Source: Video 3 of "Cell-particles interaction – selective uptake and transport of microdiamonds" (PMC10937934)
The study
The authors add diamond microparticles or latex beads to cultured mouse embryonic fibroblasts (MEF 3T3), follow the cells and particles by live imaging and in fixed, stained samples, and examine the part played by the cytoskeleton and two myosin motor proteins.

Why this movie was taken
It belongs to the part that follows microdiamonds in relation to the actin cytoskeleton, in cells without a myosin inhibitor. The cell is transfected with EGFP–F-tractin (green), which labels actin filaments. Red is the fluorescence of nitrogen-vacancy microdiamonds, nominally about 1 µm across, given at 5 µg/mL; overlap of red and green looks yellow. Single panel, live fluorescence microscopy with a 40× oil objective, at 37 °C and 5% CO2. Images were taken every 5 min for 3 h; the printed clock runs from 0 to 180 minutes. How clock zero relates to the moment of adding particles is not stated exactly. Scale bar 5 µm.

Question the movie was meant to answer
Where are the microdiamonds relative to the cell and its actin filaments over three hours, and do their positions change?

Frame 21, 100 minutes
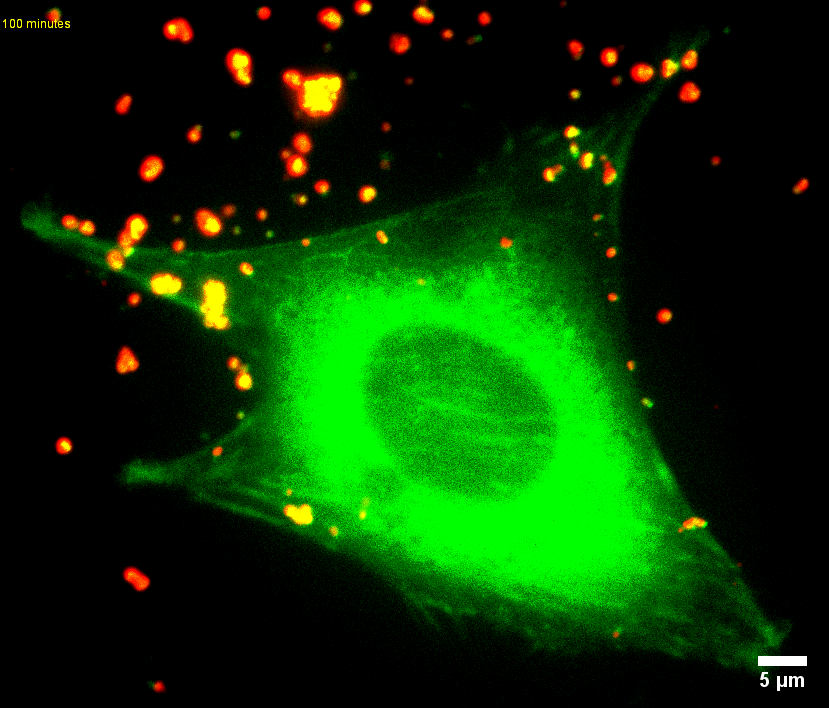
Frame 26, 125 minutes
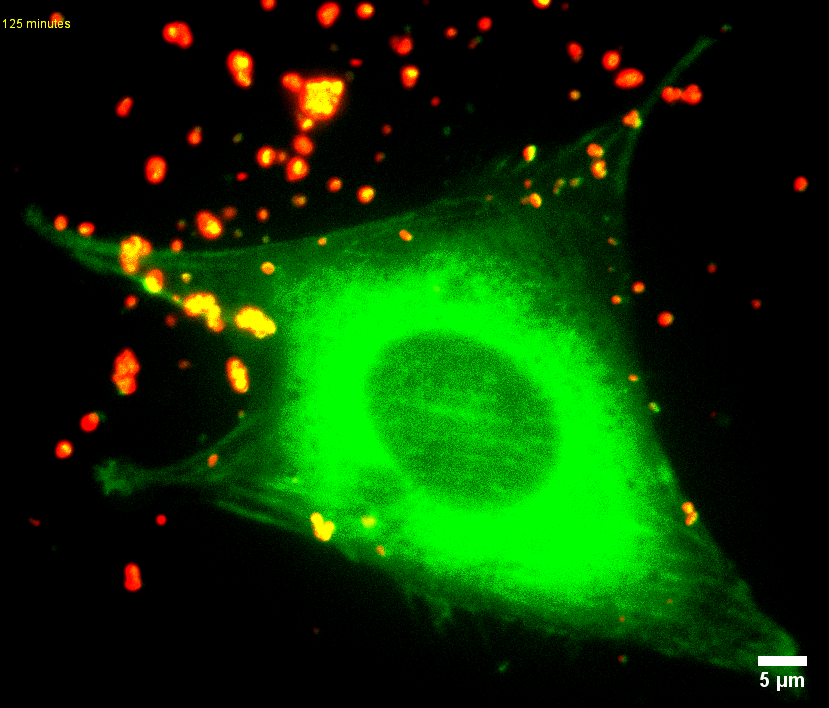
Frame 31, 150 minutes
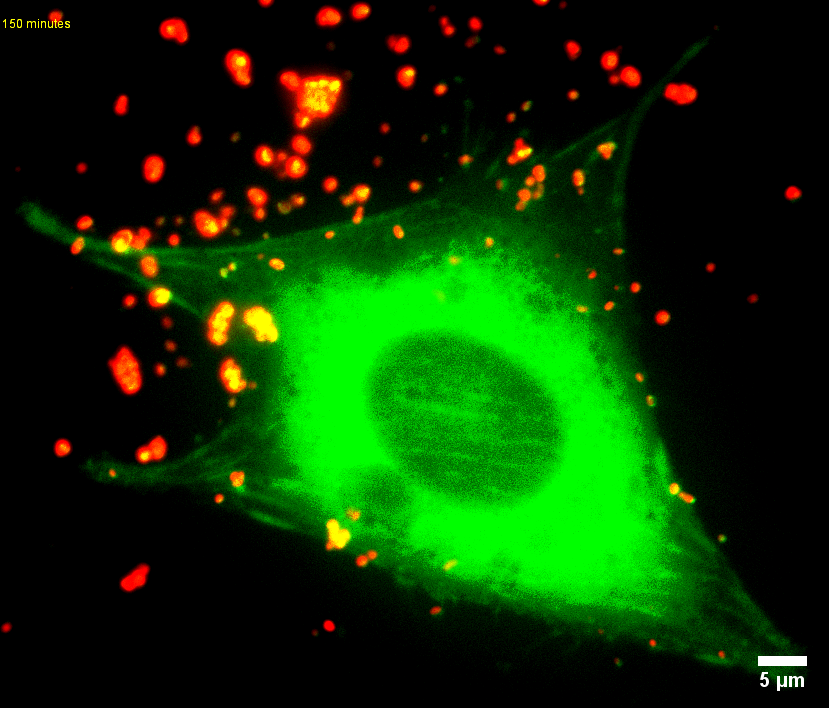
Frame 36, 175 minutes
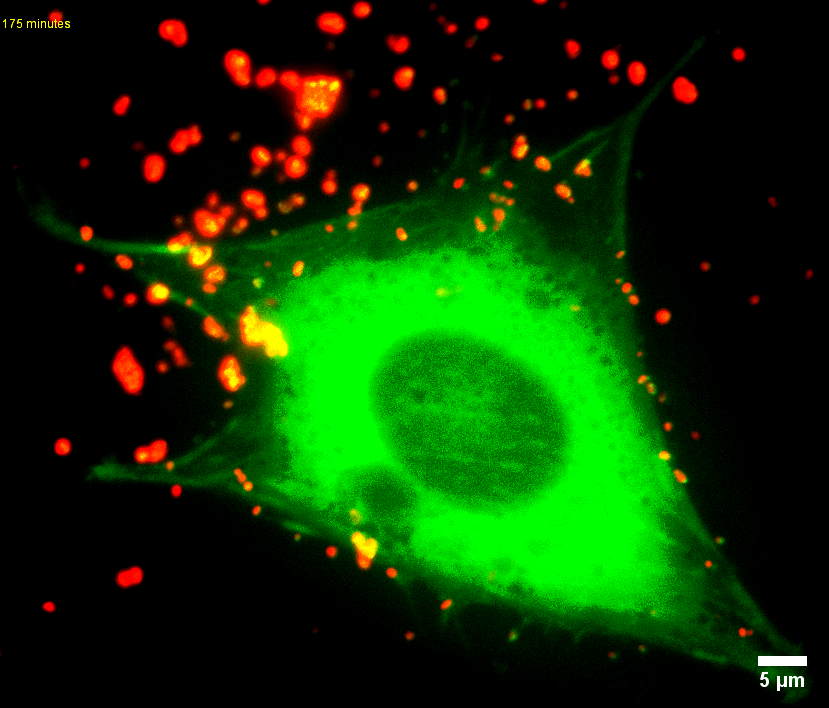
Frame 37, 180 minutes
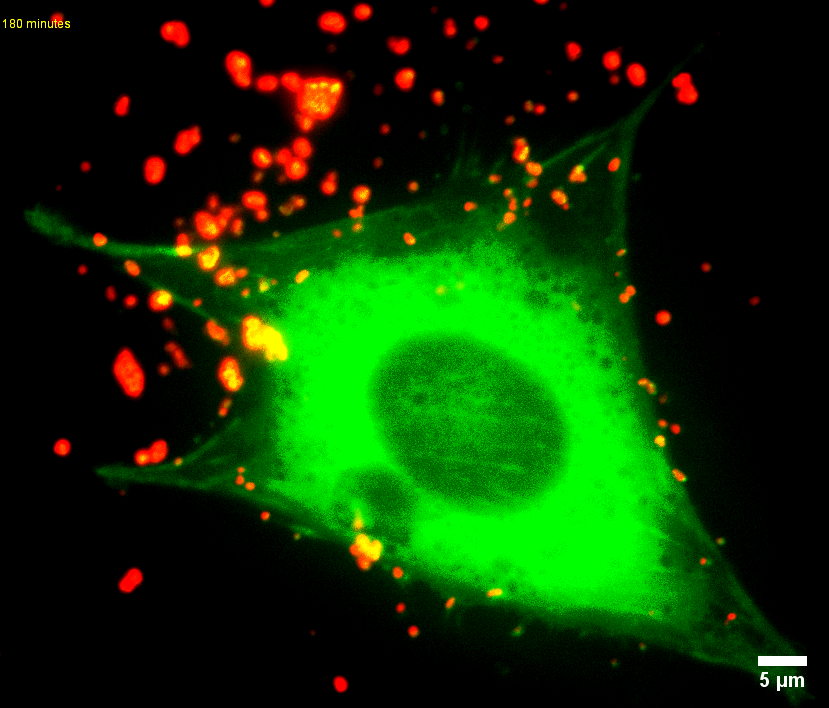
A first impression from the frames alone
Slowing around 125–155 min may be a partly cell-wide slow phase, not only a local perinuclear barrier. Seen (approximate contact-sheet positions): the leading cluster nearly stops at about 130–155 min, then gains a little at 160–165. In the same window a small diamond closer to the nucleus slows and then speeds up after 155. A diamond on the upper margin, which had slid steadily for over an hour, stops at about 125–130. The second, outer and lower left clusters also move less at 125–150 than at 150–175. One upper right diamond keeps moving about 4 µm, so the pause is not complete. Inference: a drop in cortical flow or contractility shared by much of the cell would explain this better than a fixed barrier. My earlier notes favoured local braking. The window overlaps the rise of F-tractin-poor spots.

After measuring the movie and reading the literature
Diamonds slow separately, not in one pause
In one cell, 2 of 11 followed diamonds or clusters, both on the same arm, clearly slowed at 125–150 minutes and then sped up again, while the whole set of diamonds did not change speed together, so a cell-wide pause is not supported.

The test that the idea most needs came out against it. Across ten followed diamonds and clusters in this one cell, detrended speeds do not rise and fall together (mean r = -0.03, p = 0.80) and are not low as a set at 125–150 min (p = 0.22). Tests of cause, a myosin reporter or actin speckles, and a second cell cannot be run on these data.

Part of the observation is there. After registration to off-cell diamonds, the leading cluster falls from 4.5 to 0.9 µm per 25 min and then moves at 2.3; the second cluster goes 4.4, 2.8, 3.9. These are 2 of 11 objects with a clear dip and recovery, and both lie on one arm. Counting small dips, it is 5 of 11: the diamond ahead, the lower left cluster and the rearranging outer cluster join them. The other 6 of 11 do not. The upper-margin diamond stops at about 125 min, but does not resume; two slow later; three upper-right or right-hand ones do not slow. Kymographs show both clear stops and mostly straight tracks otherwise.

The best account is separate slowdowns on a general decline. Minima range from 120 to 155 min. The leading cluster slows as its front nears the thick cell body, and the second comes up behind it. With distance regressed out, speed falls after 125 min and does not come back.

Several results go against this reading. The second cluster dips about 10 µm from the body edge, the margin diamond stops about 4 µm away, and two objects speed up near the edge, so a barrier at the edge is not the whole story; the reader was right there. Tracks near the body dip and recover (0.41, 0.21, 0.37 µm per 5 min). Ungrouped tracks gave p≤0.0005, though they count clusters repeatedly and ignore the decline. The four left/lower objects, grouped after looking, give p = 0.008 for the window and 0.034 for synchrony, but the two clusters on different arms alone give 0.072 and 0.34. I put a left-sided slow phase at about one in eight.

Leftward movement of the cell is excluded: the nuclear rim drifts right. Cell area shows no pulse. What is seen is speed; the cause is untested.

No other opened movie can test it; Video 4 is a crop of this one. The paper reports inward transport without speeds, and Fig. 2e ends earlier. Bead transport with inward actin flow that slows further in is known.

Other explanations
1. A shared temporary slowing of the left/lower objects (about 18%). For: A, B, E, G window z = -0.53, p = 0.008; r = 0.24, p = 0.034. Against: group and window chosen after looking, no correction for several tests; three of the four are on one arm; the two-arm pair B and G is not significant (r p = 0.34, window p = 0.072); G's dip on the early side is only 1.5 SE and E's less; minima differ by 20 min.
2. A cell-wide slow phase, as proposed (about 5%). For: ungrouped permutation p≤0.0005 and the grouped dip -0.38±0.11. Against: the first counts sub-peaks of one cluster separately and its null has no time trend; nearby windows also dip (110–130, 140–160); the curated test is null; upper-right objects do not slow.
3. A perinuclear barrier acting alone (about 4%). For: A's timing; near-body tracks dip. Against: B, M1, E and G as above, and a fixed barrier would not let A move on by 2.3 µm.
4. Drift, focus, display or whole-cell translation (about 3%). Static diamonds stay put and keep their width. The nuclear rim moves right by 0.20±0.21, 0.63±0.09, 0.64±0.15 µm in the three windows (control shift recovered exactly), so leftward translation is excluded. Measured from the nucleus, left-hand slowing in the window would be about 0.4 µm larger, but this offset continues afterwards and cannot make a dip with recovery.

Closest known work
Nearest opened: PMC5299216 (passages): 1 µm beads on Swiss 3T3 lamellipodia travel inward at 46.6±23.3 nm/s with the actin; it states that the flow slows in the lamellum; blebbistatin lowers it only slightly. Same: micrometre beads, 3T3-type cells, inward movement slowing further in. Differs: beads placed at the edge, seconds, no test of timing between beads; here at most about 3 nm/s.
PMC2518865 (passages): papillomavirus drawn inward along protrusions by actin flow, nearly stopped by blebbistatin. Differs: virus, filopodia, seconds.
PMC2535565 (abstract opening only): flow turns from fast to slow at new adhesions. PMC10645962 (abstract opening only): cargo traffic jams, like A and B queuing.
Left as new: only that diamonds on one cell slow at different times over three hours, a small descriptive point.

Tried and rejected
- Whole-set synchrony of curated tracks: no effect (r = -0.03, p = 0.80; window p = 0.22). It can see shared motion: A and B give r = 0.79, though p = 0.067.
- Automatic tracks with a shuffle null: p≤0.0005, pairwise r 0.15; not relied on, since tracks in one cluster are not independent and the null lacks a time trend.
- Sliding windows: nearby windows dip too, so the timing is not sharp.
- Cell area is flat (2297–2337 µm² at 125–180 min). Edge change per frame falls gradually, 70–99 µm² at 100–125, 64–89 at 130–150, 49–76 at 155–180; no pulse.
- Green kymographs at 5 min gave no usable actin flow.
- Green brightness was not used: about 36,000 saturated pixels and an almost constant frame mean suggest display normalisation.
- An earlier nuclear centroid broke from frame 30 when a dark spot merged with the nucleus; replaced by rim matching.
- Not run, because the data cannot support it: myosin II reporter, F-actin speckles, an independent cell.

